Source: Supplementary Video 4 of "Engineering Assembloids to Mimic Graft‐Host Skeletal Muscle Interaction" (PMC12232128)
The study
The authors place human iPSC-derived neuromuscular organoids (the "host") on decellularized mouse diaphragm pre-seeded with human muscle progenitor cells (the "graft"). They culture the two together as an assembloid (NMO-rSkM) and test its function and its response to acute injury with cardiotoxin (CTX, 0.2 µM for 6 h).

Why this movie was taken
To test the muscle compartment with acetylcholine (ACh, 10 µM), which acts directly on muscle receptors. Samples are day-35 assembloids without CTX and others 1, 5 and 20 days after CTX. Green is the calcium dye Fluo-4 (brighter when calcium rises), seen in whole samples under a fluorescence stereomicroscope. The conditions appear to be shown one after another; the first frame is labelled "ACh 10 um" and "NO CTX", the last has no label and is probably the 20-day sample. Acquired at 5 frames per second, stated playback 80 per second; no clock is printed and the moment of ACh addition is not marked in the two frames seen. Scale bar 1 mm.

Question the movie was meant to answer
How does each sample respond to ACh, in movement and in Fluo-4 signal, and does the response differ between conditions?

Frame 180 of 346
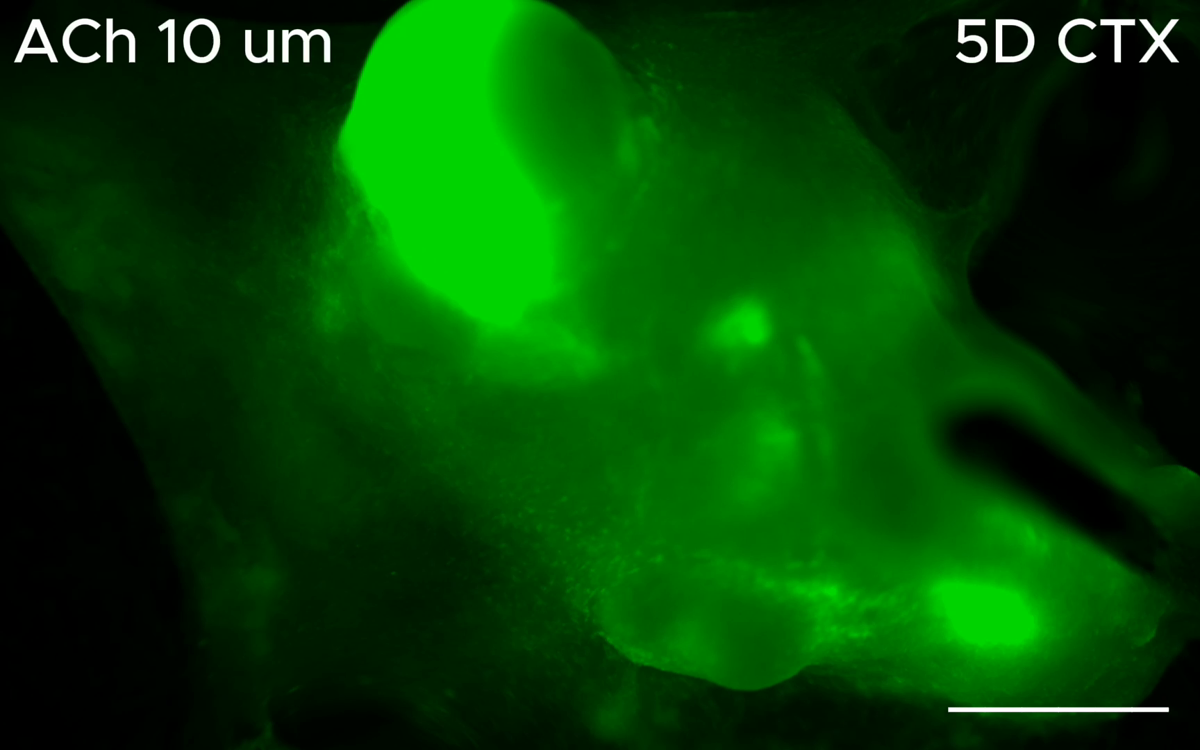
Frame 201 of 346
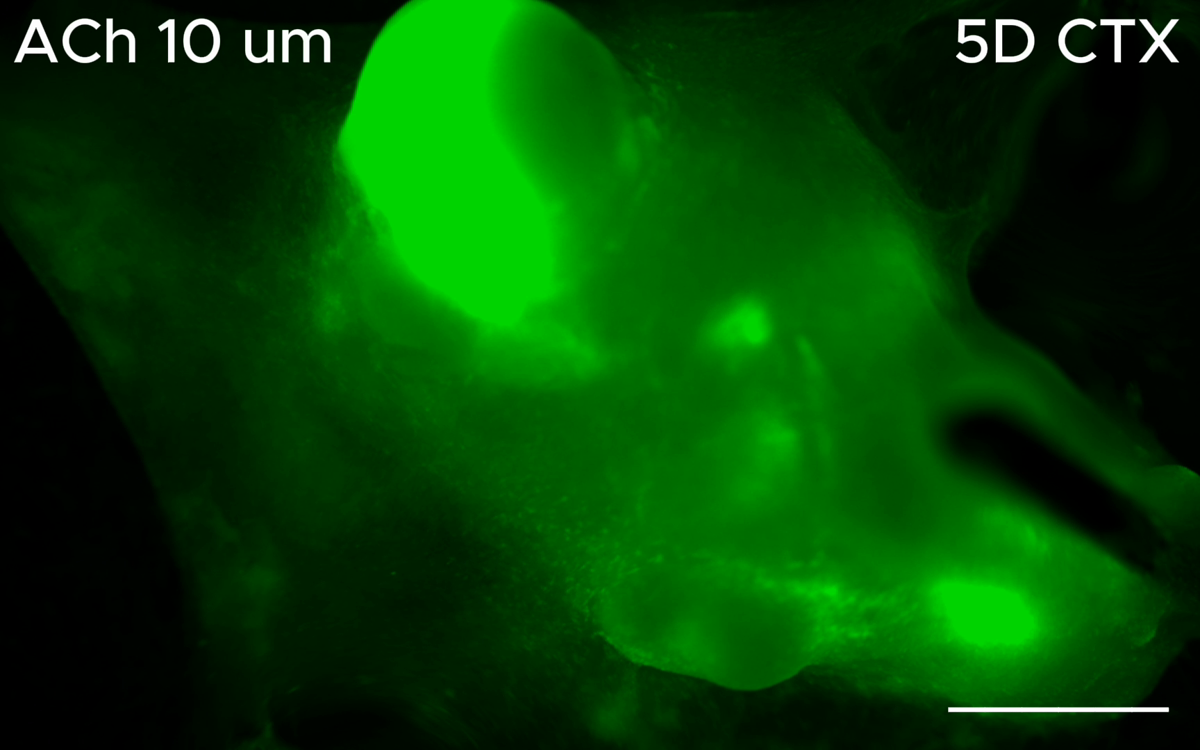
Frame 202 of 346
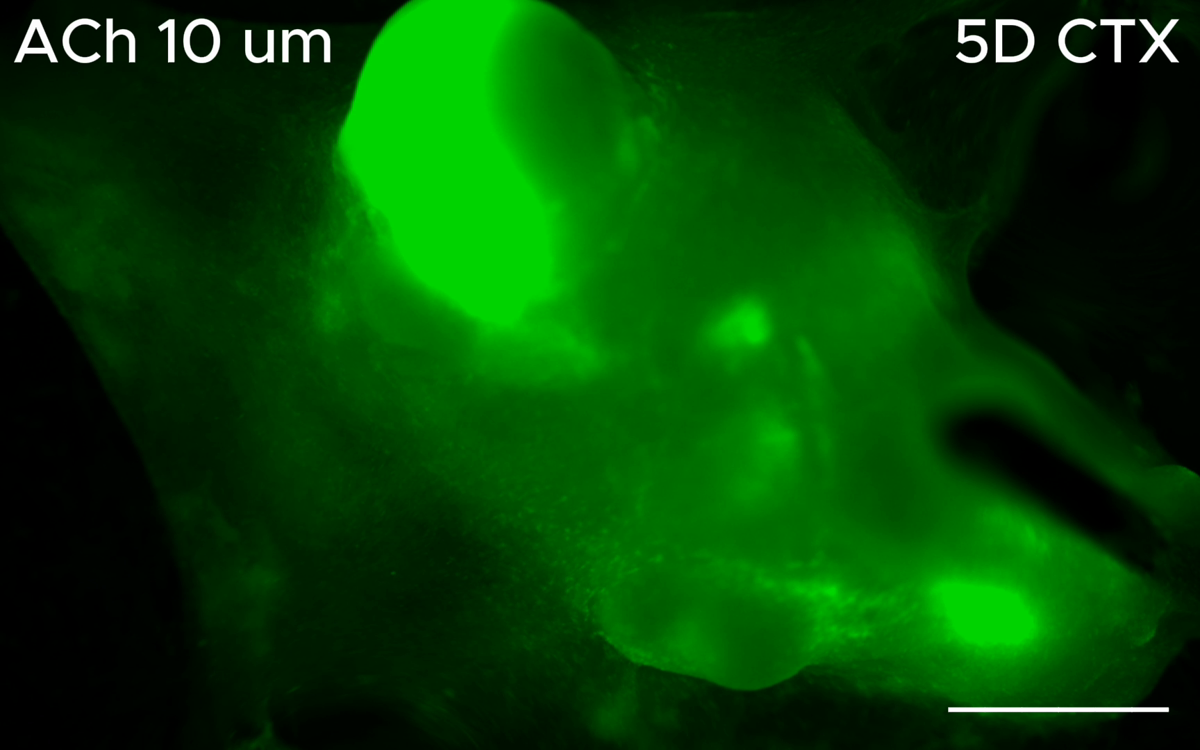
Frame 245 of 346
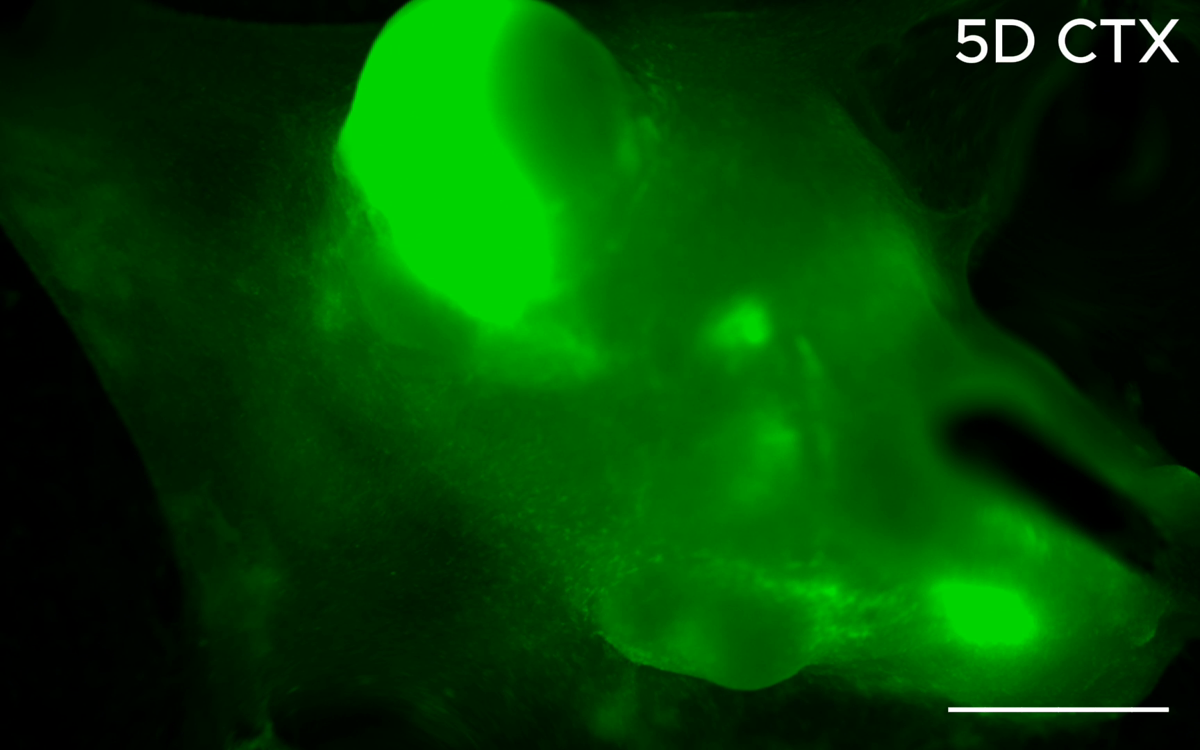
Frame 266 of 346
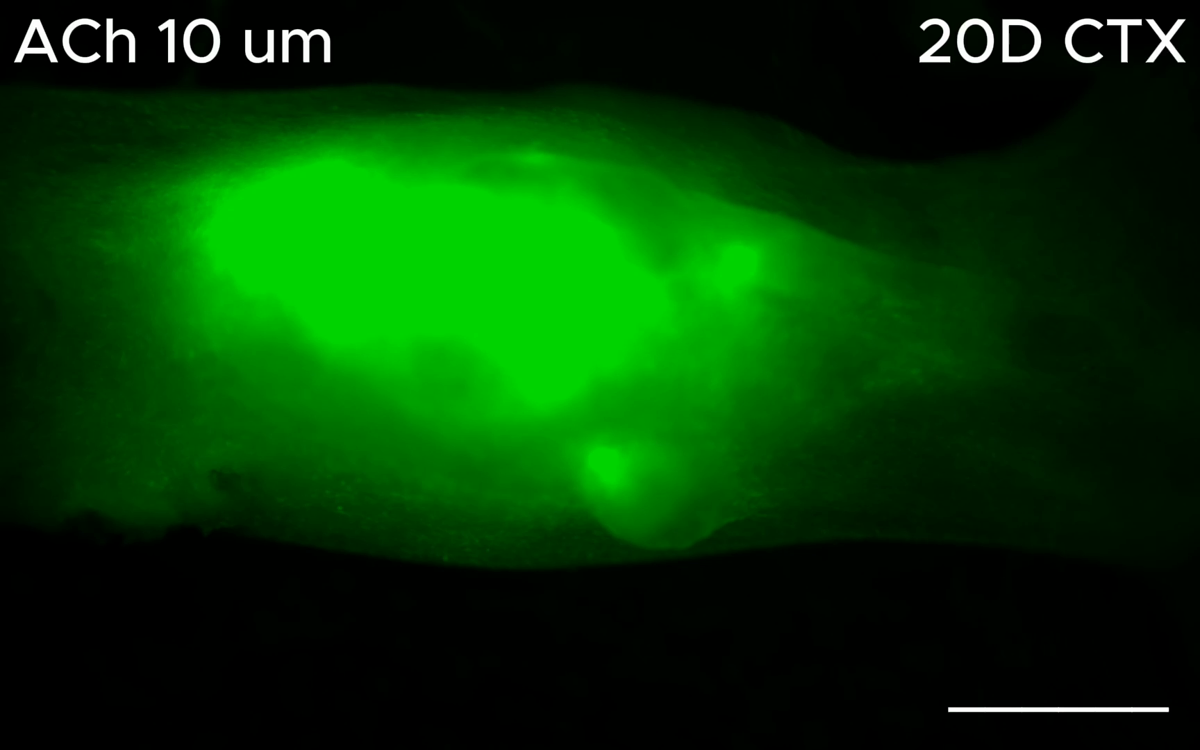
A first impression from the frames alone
Widespread Fluo-4 rise with almost no contraction five days after cardiotoxin. Seen: Fluo-4 in the thin left sheet jumps 5-6% in one recorded interval over about 2 mm, builds to about 10%, then falls to about 6%, while mean shortening stays under 0.1%. The uninjured and 20-day samples shorten by about 0.5-0.6% with rises of similar size. Known: regenerating muscle cells spread fetal-type ACh receptors over their surface before their myofibrils are mature. Inference: excitation and calcium signalling may return before calcium can be turned into force. Alternatives are ACh-responsive progenitors, neurons or other cells; a sheet too sparse or too tethered to shorten; and a depth change, since specks and the outer edge sharpen at the same moment.

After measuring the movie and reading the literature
Injured muscle sheet lights up, shortens only weakly
In one lab-grown human muscle sheet filmed five days after a toxin injury, acetylcholine gave a clear, slow calcium rise with only weak shortening; one uninjured sheet without the organoid shortened even less for a similar rise, so the mismatch is not shown to be special to injury or repair.

Acetylcholine opens receptors on muscle cells, calcium rises, and the cells should shorten. The first reader saw calcium rise with almost no shortening five days after cardiotoxin, and proposed that calcium signalling returns before force. Force, cell identity and a second five-day construct are all missing, so the mechanism cannot be tested here.

The calcium rise is real in the 1 five-day clip available. In the dim left sheet Fluo-4 jumps about 5% between frames 201 and 202, peaks at 11.3% and is about 7.5% at the end, against noise of 0.13%. The rest only steps down about 1%. What appears to be the same construct given glutamate drops 1.5% without a rise, and bungarotoxin-treated uninjured tissue given acetylcholine also only drops. Contrast rises too, so a small focus shift remains possible.

'Almost no contraction' is overstated. The left sheet shortens up to 0.33% on one axis and stretches 0.15% on the other; averaging hides this. The size is filter dependent (0.20-0.33%), and about 0.1% appears with glutamate alone, so part may be handling.

Is shortening low for the calcium? Locally, yes: 0.40%, below 4 of 4 responding clips that contain an organoid (0.79-2.24%). But per unit of calcium it is only about 1.4-fold below one uninjured assembloid, and fitted over half the field it equals the twenty-day sample. The deficit therefore depends on scale and comparator.

One uninjured recellularized muscle without organoid gives a 6.7% rise with only 0.12% shortening. A large calcium response with little movement is thus not specific to injury, though this is a single clip. The authors describe that tissue as sparse myotubes, and their staining shows short, thin, disordered fibres at five days. Sparse or poorly aligned fibres are the simplest account, by inference; immature myofibrils or spared graft cells remain possible.

The paper plots both halves: a slow five-day fluorescence curve above day one, and five-day displacements with the shortest tail, though in its third replicate day five moves more than day one. It treats fluorescence as contraction and calls the two 'in line'. The nearest published result is that in human iPSC myocytes calcium transients operate before they can trigger contraction.

What remains is a caution: whole-field Fluo-4 change should not be read as contraction in this system. Regeneration-specific uncoupling is possible but unproven.

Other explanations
1. Calcium release recovers before force-making myofibrils (the reader's idea): about 20% as main cause. For: eMHC-positive new fibres at 5 days; calcium precedes contraction in young human iPSC myocytes (PMC5756430); across the paper's 3 replicates 5D fluorescence is above 1D while displacement is not (Figure 5b,d,e). Against: the 5D sheet probably shortens somewhat; uninjured rSkM has a weaker ratio; at half-field scale 5D matches 20D. Needs local sarcomere staining and permeabilized force.
2. Graft cells that survived cardiotoxin: about 12%. For: slow rSkM-like course. Against: the filmed 1D construct has no rise, but it is a different construct.
3. Tethering or load of the sheet as main cause: about 5%. Untestable without force.
4. Non-muscle cells with ACh receptors: about 5%. Against: BTX abolishes the ACh rise, but only tested in an uninjured assembloid; axons are shortest at 5 days.
5. Focus, addition or dilution artefact as cause of the rise: <3%. Against: same-field glutamate steps -1.5% with no rise; BTX+ACh and 1D ACh also step down; defocus should not raise a 2 mm area for 40 frames (inference). For: fine contrast rises from 2.05 to 2.32, so some focus change is not excluded.

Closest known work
Nearest: PMC5756430 (opened, passages): human iPSC-derived skeletal myocytes, calcium transients operate within days but trigger contraction only after about one week. Same: human iPSC muscle, calcium before effective contraction. Differs: normal 2D differentiation, depolarization, no injury. Left as new: only a possible instance in one injured construct, not separated from sparse fibres.
PMC9745484 (opened, passages): human engineered muscle, no measurable force 2 days after CTX, 57% by 21 days; no day-5 calcium-force comparison in the passages read.
PMC6996344 (opened, passages): rat engineered muscle after CTX; no such mismatch in the passages read.
PMC4650824 (opened, passages): immature C2C12 myotubes rarely contract; mouse line, no injury.
PMC12232128 (source, opened): plots both measures.

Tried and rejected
Addition or dilution as cause of the rise: rejected with 5D glutamate, BTX and 1D clips. Repeated frames: none in the response. Strain produced by brightness change alone: -0.009%. Insensitive method: 0.5% recovered. Clipped cores: excluded. Area-mean strain as a contraction measure: rejected, since uniaxial shortening and lateral stretch cancel (5D and Video 3 both -0.17%). Slow decay as a 5D hallmark: rejected, Video 3 and rSkM also decay slowly. Strain without calcium also occurs: 20D glutamate -0.22% with 0.7% rise, so strain is not a pure readout. Caveats: one construct per condition, 20D baseline two frames, patches overlap.

